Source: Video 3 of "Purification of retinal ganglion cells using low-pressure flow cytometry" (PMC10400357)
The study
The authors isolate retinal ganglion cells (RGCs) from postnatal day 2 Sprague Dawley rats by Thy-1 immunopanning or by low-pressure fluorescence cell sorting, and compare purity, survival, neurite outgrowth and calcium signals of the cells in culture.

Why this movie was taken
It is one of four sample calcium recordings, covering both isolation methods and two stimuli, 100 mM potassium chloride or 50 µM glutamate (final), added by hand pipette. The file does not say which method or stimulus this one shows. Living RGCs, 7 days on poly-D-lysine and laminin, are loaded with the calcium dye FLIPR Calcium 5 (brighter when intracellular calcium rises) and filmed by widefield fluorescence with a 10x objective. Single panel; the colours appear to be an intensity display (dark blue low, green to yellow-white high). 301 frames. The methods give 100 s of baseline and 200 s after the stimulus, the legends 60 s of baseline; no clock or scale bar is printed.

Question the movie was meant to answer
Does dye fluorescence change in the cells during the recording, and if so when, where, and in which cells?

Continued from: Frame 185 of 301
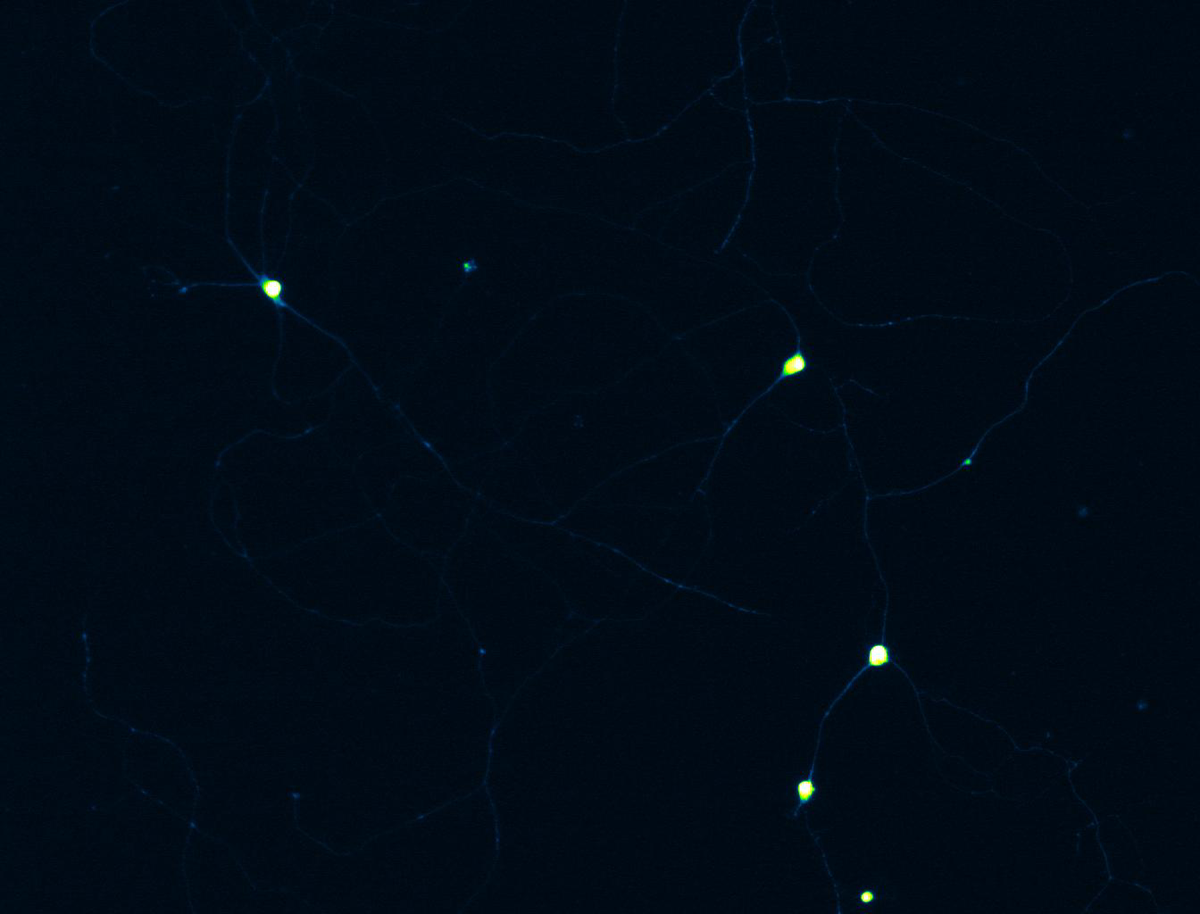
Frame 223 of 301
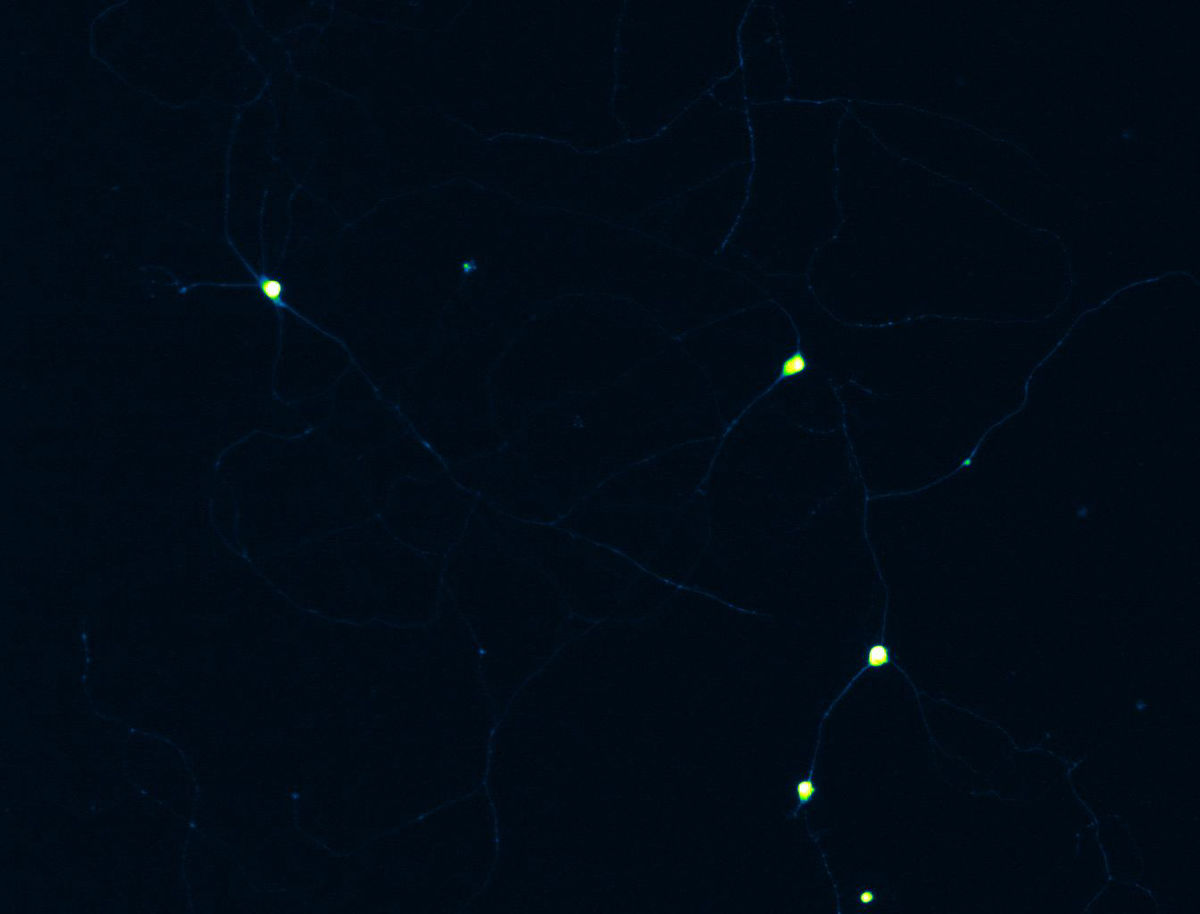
The ganglion cells still hold raised calcium almost two minutes past the shared onset at the assumed rate, but three of the four somata continue a slow descent. The soma outside the pair has little saturated core left, and the cores of the joined pair have shrunk further. The looping neurite reaches its lowest level since the stimulus, near frames 205 to 220, still well above baseline, while the multipolar cell's processes stay almost level. Dye bleaching may contribute, but the neurite-free spot fades much less than these somata. No new spontaneous rise can be made out, though saturation would hide one in part of the somata.

So gradual a decline suggests that extrusion runs slightly ahead of calcium entry. Nothing indicates washout, so lingering stimulus probably keeps some channels open while pumps and exchangers work against the inflow. Neither this nor the persistence separates potassium from glutamate.

The neurites keep their course and dye, so the membranes appear intact so far. The processes around the loop have become more clearly dotted, with bright points separated by dimmer stretches, while the multipolar cell's long neurite is unchanged. Their width has not narrowed, so sharper focus does not explain the dots. In other neurons, excessive glutamate-receptor activation beads dendrites, and the beads hold high calcium (PMC12502544), so mild beading is possible here.

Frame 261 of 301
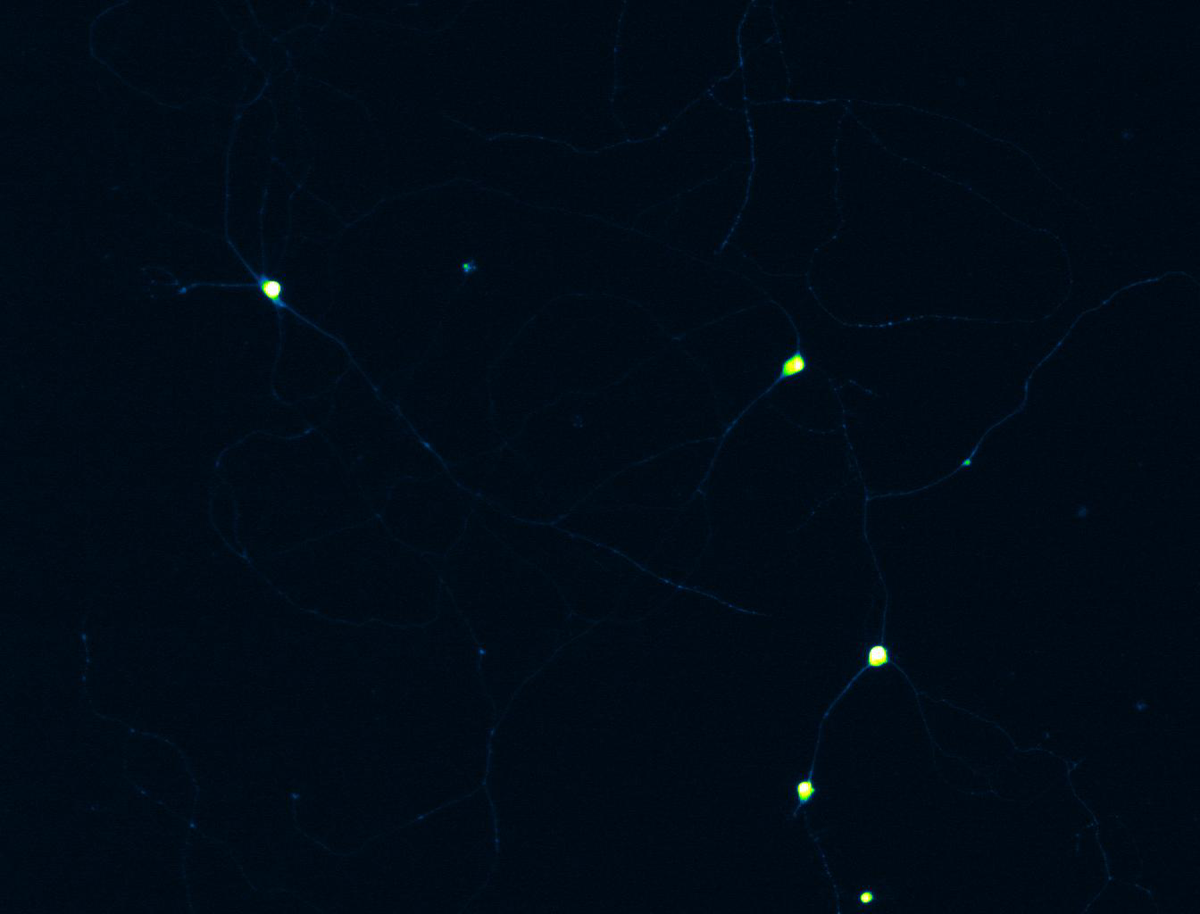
The ganglion cells remain well above baseline, now about two and a half minutes past the shared onset at the assumed rate, while the joined pair and the soma outside it keep declining slowly. One compartment reverses: the lower part of the looping neurite brightens again from about frame 220 to 261, although the somata in view do not. Calcium re-entering that neurite, for instance from renewed activity of an owner outside the field, would fit, but a local change in its height relative to the focal plane could mimic it. Elsewhere, persistence still fits sustained entry nearly balanced by extrusion, without excluding impaired clearance.

The thin neurites near the multipolar cell carry small bright points that keep their positions from frame 223 to 261. These are probably stationary varicosities, where a thicker stretch holds more dye or mitochondria, rather than organelles in transport or travelling calcium waves, and they do not become more pronounced along the cell's long neurite. The looping neurite and its neighbours differ: they remain dotted, more so than soon after the response began. That is compatible with mild beading under calcium or ionic load, though this resolution cannot tell swelling from bright mitochondria. The round body near the pair has dimmed only slightly, so its status remains open.

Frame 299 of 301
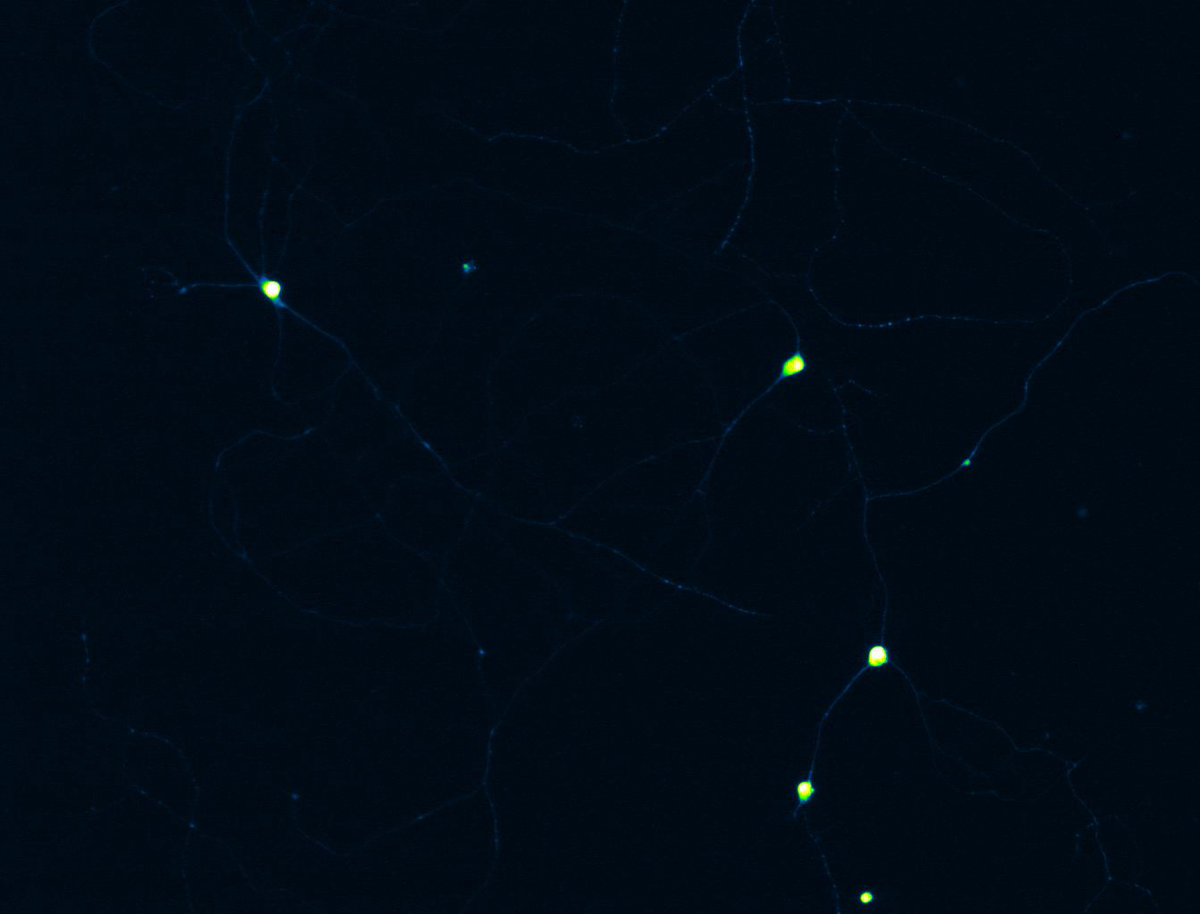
The ganglion cells end the recording with calcium still well above baseline, a little over three minutes past the shared onset at the assumed rate, but lower than at their peak. The soma outside the pair no longer saturates, and only smaller cores of the joined pair still do. The lower looping neurite has continued to brighten, and it and its neighbours are now plainly dotted, while the multipolar cell's processes hold their level and texture.

Purification may help explain the persistence: in intact retina, Müller glia take up glutamate and buffer potassium, but a glia-poor culture would probably leave either stimulus in the bath. Impaired clearance remains possible, and without washout the movie cannot show whether the cells could recover.

Overall, one cell showed clear reversible spontaneous rises and two others weaker ones before the shared response, which then reached their somata and most neurites within a few frames and the multipolar cell's processes a little later. The neurites remain traceable and the somata retain dye, so no gross membrane failure is visible; the dotted neurites may be an early sign of strain, with mitochondrial dye or calcium as an alternative. Neither the stimulus nor the isolation method can be identified from these signals.

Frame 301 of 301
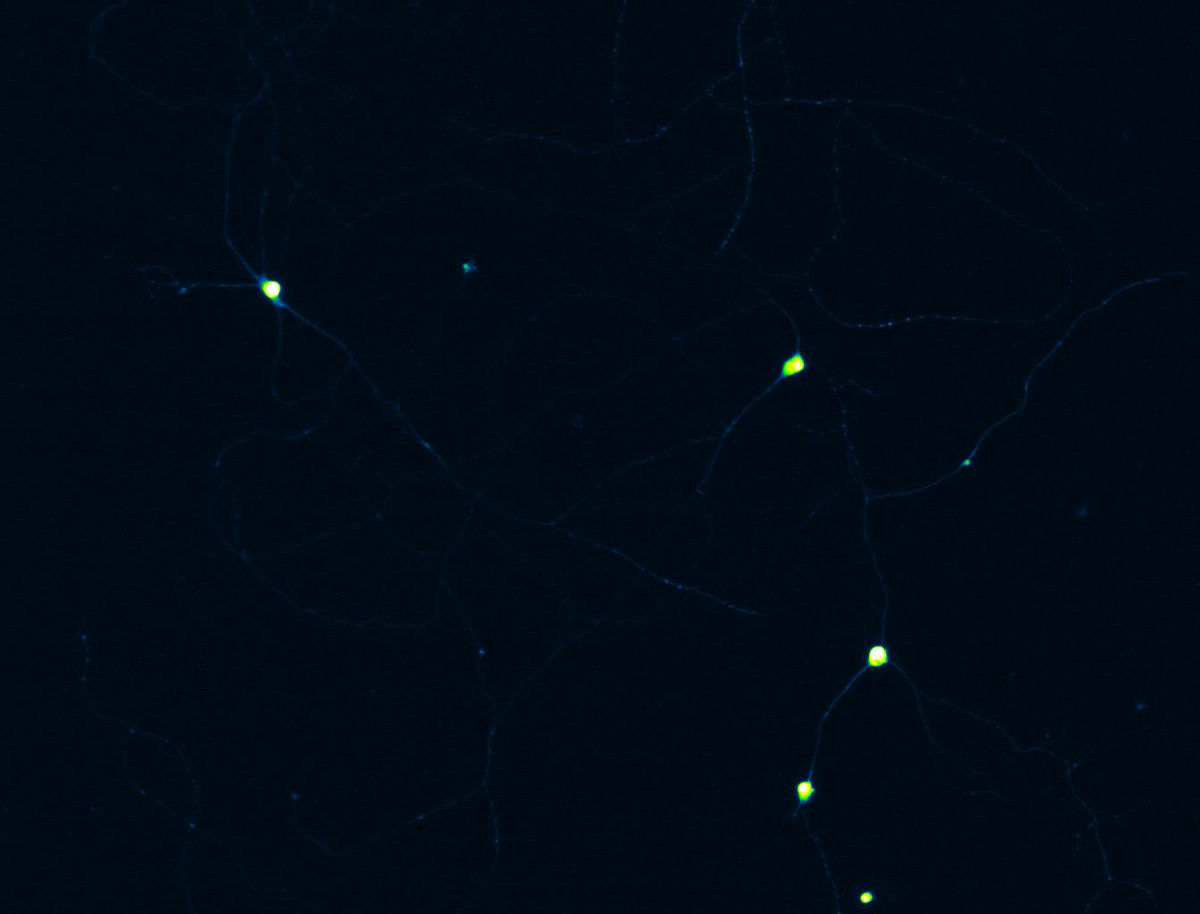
The ganglion cells do not visibly change over these last two frames: all four neurite-bearing somata keep a high calcium signal, and the faint differences along the multipolar cell's thin processes are no larger than flicker. Two seconds at the assumed rate is too short to reveal slow recovery or injury, so this adds only that calcium is still raised at the final frame.

The movie therefore answers its question with a yes. Calcium rose spontaneously and clearly in one cell, and weakly in its partner and in the soma outside the pair, each at its own times. It then rose in the readable somata and many neurites together from frame 106, peaked near frame 112 and fell slowly without returning to baseline. The multipolar soma was near saturation throughout, so its response is inferred only from its processes. Continuing entry through channels held open by the remaining stimulus is still the simplest explanation for the long elevation, although weakened calcium clearance is not excluded.

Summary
These purified retinal ganglion cells keep resting calcium low by pumping it out of the cytosol or into stores, so opening calcium channels quickly raises the dye signal. Times assume about one frame per second. During baseline, one soma of the apparently joined pair raised its calcium on its own around frames 30–50, peaking at 39 and clearing by 52, then jumped again at frames 90 and 102. Its partner made small rises at frames 56–59, 82 and 100, and the soma outside the pair waxed and waned weakly. From frame 106, the readable somata and many existing neurites brightened together, probably because a bath stimulus depolarised them and opened voltage-gated channels, with glutamate receptors also contributing if glutamate was added. Soma cores saturated by frame 109, and the signal peaked near frame 112. It then declined slowly in the somata outside the multipolar cell and in many neurites, yet stayed well above baseline to frame 301, more than three minutes after onset. Continued entry slightly outpaced by extrusion probably explains this, although impaired clearance is possible. The neurites stayed traceable, but some became progressively dotted.

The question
Yes, dye fluorescence changes, and the movie answers clearly for three of the four neurite-bearing somata. The paired soma that was most active rises reversibly before the shared response. It, its partner and the soma outside the pair then rise from frame 106, are far brighter by frame 107 than in frame 1, as are many neurites, and remain raised but falling at frames 147, 261 and 301. The answer is partial for the multipolar cell, whose soma is near saturation from frame 1; only its processes, which brighten a few frames later, suggest a response. The neurite-free spot near it shows no rise, arguing against a general illumination increase. The round body near the pair rises slowly to about frame 130 and falls only slightly afterwards, so a living cell without neurites and a leaking damaged one both remain possible. Saturation hides true peaks, and neither the stimulus nor the isolation method can be identified.

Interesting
1. The paired cells are both spontaneously active, but out of step: the partner rises at frames 56–59, 82 and 100, the brighter cell near 39, 91 and 102. The joining neurite brightens with the brighter cell only. Independent intrinsic firing is likely, and the contact may not be a working synapse. The timing is clear; the cause is a guess. Tetrodotoxin, glutamate-receptor blockers and paired patch recording would separate these.

2. The multipolar cell's processes lag: most neurites in view pass half their rise by frames 107–108, its own near 110, and the distal continuation near frame 113, rising until about 168. It then holds its level while other neurites fade. It may have different calcium channels or clearance, or the stimulus may have reached it later. The delay is clear, the continuation's owner and the cause uncertain. Faster imaging with uniform perfusion, then axon and channel staining, would help.

3. The looping neurite and its neighbours without a soma in view become dotted between about frames 112 and 301, as stretches between bright points dim more than the points, and the lower loop brightens again after about frame 220. The multipolar cell's long neurite shows neither change. This may be mild beading under calcium or ionic load, or dye and calcium held in mitochondria; a focus change could contribute to the rebrightening. A mitochondrial dye, a calcium-insensitive volume marker, higher magnification and washout would test this.

